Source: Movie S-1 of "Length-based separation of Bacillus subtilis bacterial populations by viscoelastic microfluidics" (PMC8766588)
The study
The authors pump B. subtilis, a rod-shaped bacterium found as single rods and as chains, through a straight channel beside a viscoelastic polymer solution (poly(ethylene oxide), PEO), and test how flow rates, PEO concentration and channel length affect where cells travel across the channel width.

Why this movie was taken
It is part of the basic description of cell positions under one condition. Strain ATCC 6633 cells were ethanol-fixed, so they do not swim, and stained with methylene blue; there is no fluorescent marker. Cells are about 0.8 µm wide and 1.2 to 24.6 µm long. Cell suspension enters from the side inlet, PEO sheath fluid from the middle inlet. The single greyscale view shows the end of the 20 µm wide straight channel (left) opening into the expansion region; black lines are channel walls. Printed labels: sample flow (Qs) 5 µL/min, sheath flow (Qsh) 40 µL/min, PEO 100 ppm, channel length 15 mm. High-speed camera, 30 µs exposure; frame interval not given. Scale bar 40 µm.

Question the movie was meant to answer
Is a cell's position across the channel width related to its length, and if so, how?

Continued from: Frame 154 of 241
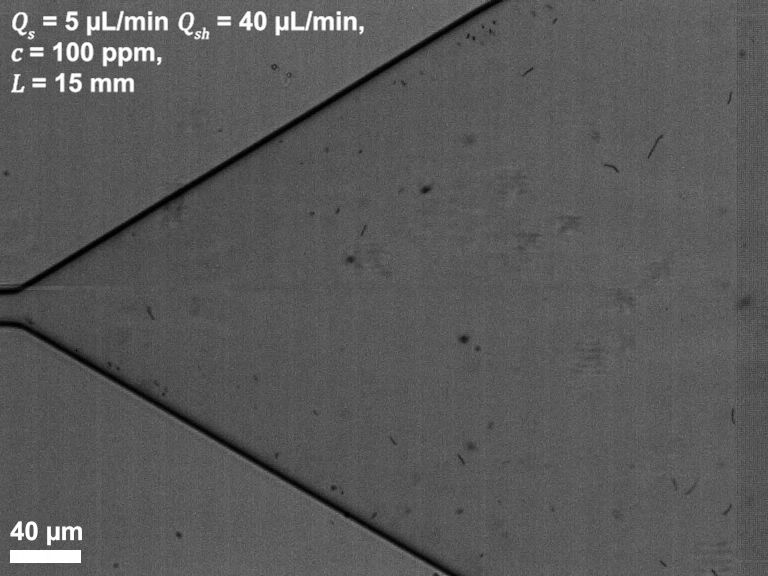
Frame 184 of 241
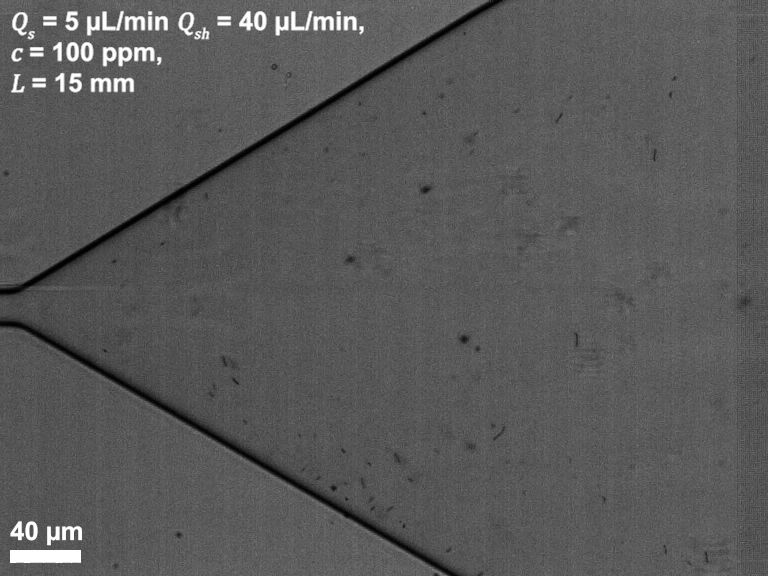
A dense batch of mostly short cells comes out along one side, ordered loosely by length. A slender body about 10 µm long, probably a short chain, is innermost of the batch, drifting from about 0.33 to 0.41 of the way to the wall. Rods of 5–6 µm follow at about 0.65 and 0.8, and compact cells crowd near 0.9. A fresh group repeats this: a 6 µm rod at 0.4, a 5 µm rod at 0.5, and smaller bodies at 0.65–0.8. This supports upstream migration increasing with length, although a 6–7 µm rod at 0.38 on the opposite side is slightly farther in than the 10 µm body.

That body catches a compact cell, briefly forms a Y with it, then passes it, so they were not joined and probably differ in depth.

The bent 8 µm body stays near 0.1 while its curve first bulges downstream, straightens, bulges upstream for about 15 frames, and is now nearly straight again. A stiff, bent chain rolling about its long axis would explain this back-and-forth better than simple unbending.

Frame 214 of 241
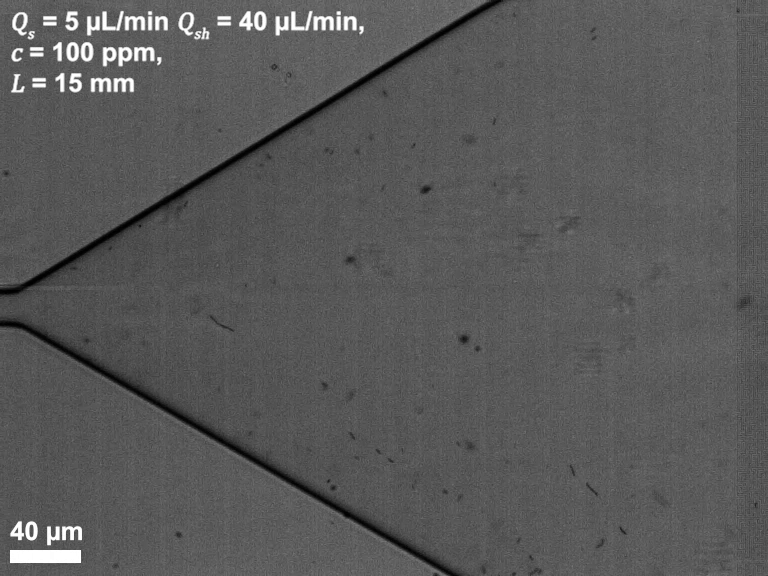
The flow brings out the clearest chain since the slender pair, and it lies far inside the short cells. This thin, gently curved body, about 16 µm long and probably several cells still joined, is only 0.12 of the way from centreline to wall. At this same distance from the outlet, where the early outward drift is comparable, a new 8–9 µm rod passed at 0.43 and the 6 and 5 µm rods at about 0.4 and 0.5. That supports length-dependent migration upstream. Yet the 29 µm chain ran near a quarter early on, so position does not track length strictly, perhaps because entry points differed.

The 8–9 µm rod starts about 50 µm behind the 6 µm rod, lies alongside it briefly like a fork, then pulls about 15 µm ahead, so they were never joined and probably differ in depth. Both end near 0.5, showing little separation at intermediate lengths. Bodies of 3–5 µm follow mostly at 0.6–0.7 on both sides.

The bent 8 µm body near 0.1 bulges downstream again and then straightens once more before leaving. This second reversal, at constant length, strongly favours a rigid bent chain turning over repeatedly.

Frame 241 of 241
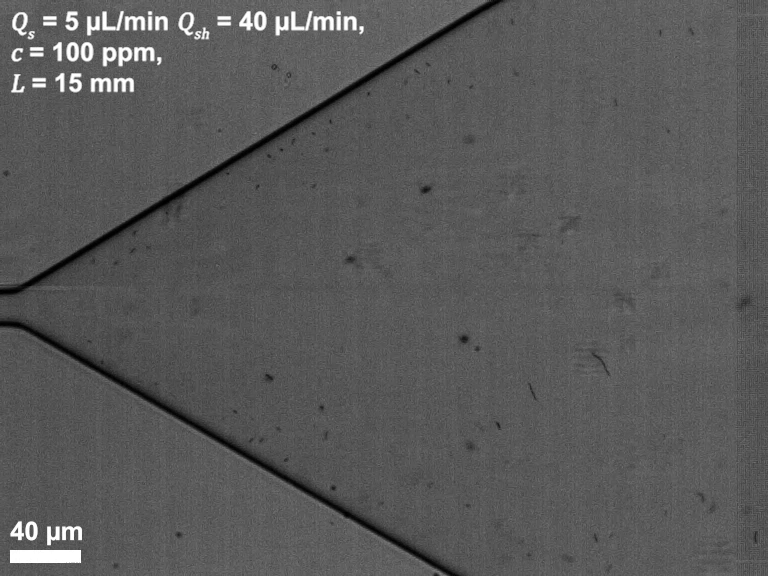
The flow ends the movie with a cleanly length-ordered trio on one side. Each drifted outward after leaving the outlet and then nearly settled: the 16–17 µm chain from 0.12 to about 0.15 of the way to the wall, a slender rod or short chain of 10–11 µm from about 0.19 to 0.26, and a short rod of about 4–5 µm from about 0.27 to 0.38. Compact cells, on both sides, come out at 0.6–0.95. This fits upstream elastic and inertial migration leaving longer bodies farther inward.

The chain's gentle curve bulges upstream, nearly straightens, then bulges downstream while its length holds. As with the 8 µm body, a bent chain rolling about its long axis probably explains this, though flexing at cell junctions is possible.

Overall, longer cells tend to leave nearer the centreline, but scattered exceptions, including the 29 µm chain, make this a statistical trend. The migration itself happens out of view, and this single condition cannot separate elastic from inertial effects.

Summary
*Bacillus subtilis* daughters that divide without being cut apart remain joined as chains, so bodies of similar width differ greatly in length. These cells are ethanol-fixed, so flow alone moves them. They probably enter near the walls, and elastic stress in the PEO, with fluid inertia, probably pushes longer bodies farther inward along the 15 mm channel, out of view. The expansion spreads the exiting streams.

Only frame numbers give timing, and some frames repeat or skip. By frame 25, short rods follow the walls, some longer bodies travel farther in, and a blurred, curled body has opened from a ring into an arc. From frame 29 a bent chain, about 28–29 µm along its contour, is carried out; its bend opens until it is nearly straight around frame 51, and it then shows a shallow S. Slender chains of about 11 and 15 µm pass each other between frames 124 and 154. A 16–17 µm chain exits near the centreline by frame 214, and frame 241 shows a length-ordered trio. Cells drift slightly outward as the stream widens, but little re-sorting by length is visible.

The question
Yes, as a statistical trend: longer cells leave nearer the centreline, and short cells crowd the walls. Among about 400 sharply focused tracks 190–280 µm from the outlet (some bodies counted more than once), the median position, from 0 at the centreline to 1 at the wall, falls from about 0.8 at 3–4.5 µm to 0.5 at 6–8 µm and 0.4 at 8–11 µm (rank correlation −0.44). The trend appears on both sides and in both halves of the movie. Two other movies of the same condition, closer to the outlets, also show longer cells farther from the side wall. Frame 241 shows it best: bodies of about 16–17, 10–11 and 4–5 µm lie at about 0.15, 0.26 and 0.38.

The scatter is wide. The 29 µm chain ran at 0.26–0.35, beside a 7 µm rod, the curled body at about 0.4, and a body of about 4 µm stayed near 0.05 (frames 55–108). Few bodies exceed 11 µm, depth is unknown, and migration itself is not shown. One condition cannot establish its cause.

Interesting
1. The longest chain bends locally and opens from acute to nearly straight (frames 33–51) while its contour length holds, and a curled body opens in frames 1–25. A septal junction may be more flexible than the cell walls beside it; in other *B. subtilis* fibres, variation in tensile strength was traced to the septa (PMC5380956). Moderately sure of unbending, unsure of the site. Septum or membrane staining with controlled stretching could test it, comparing fixed and live chains.

2. Curved bodies reverse their apparent curvature: an 8 µm body twice (frames 154–208), a 16 µm chain once (214–241), and the inner end of the longest chain (46–61). Stiff, curved chains are probably rolling, perhaps with curvature set during growth or fixation. Fairly sure for the 8 µm body; flexing remains possible for the others. Two-angle or three-dimensional high-speed imaging would separate these.

3. The longest chain and the curled body are not innermost. Folding may make a chain behave as a shorter body and so reduce its inward migration, or these may have entered at a different depth. This is a guess from two bodies. Tracking length, shape and depth from inlet to outlet, with autolysin mutants supplying many long chains, would test it.

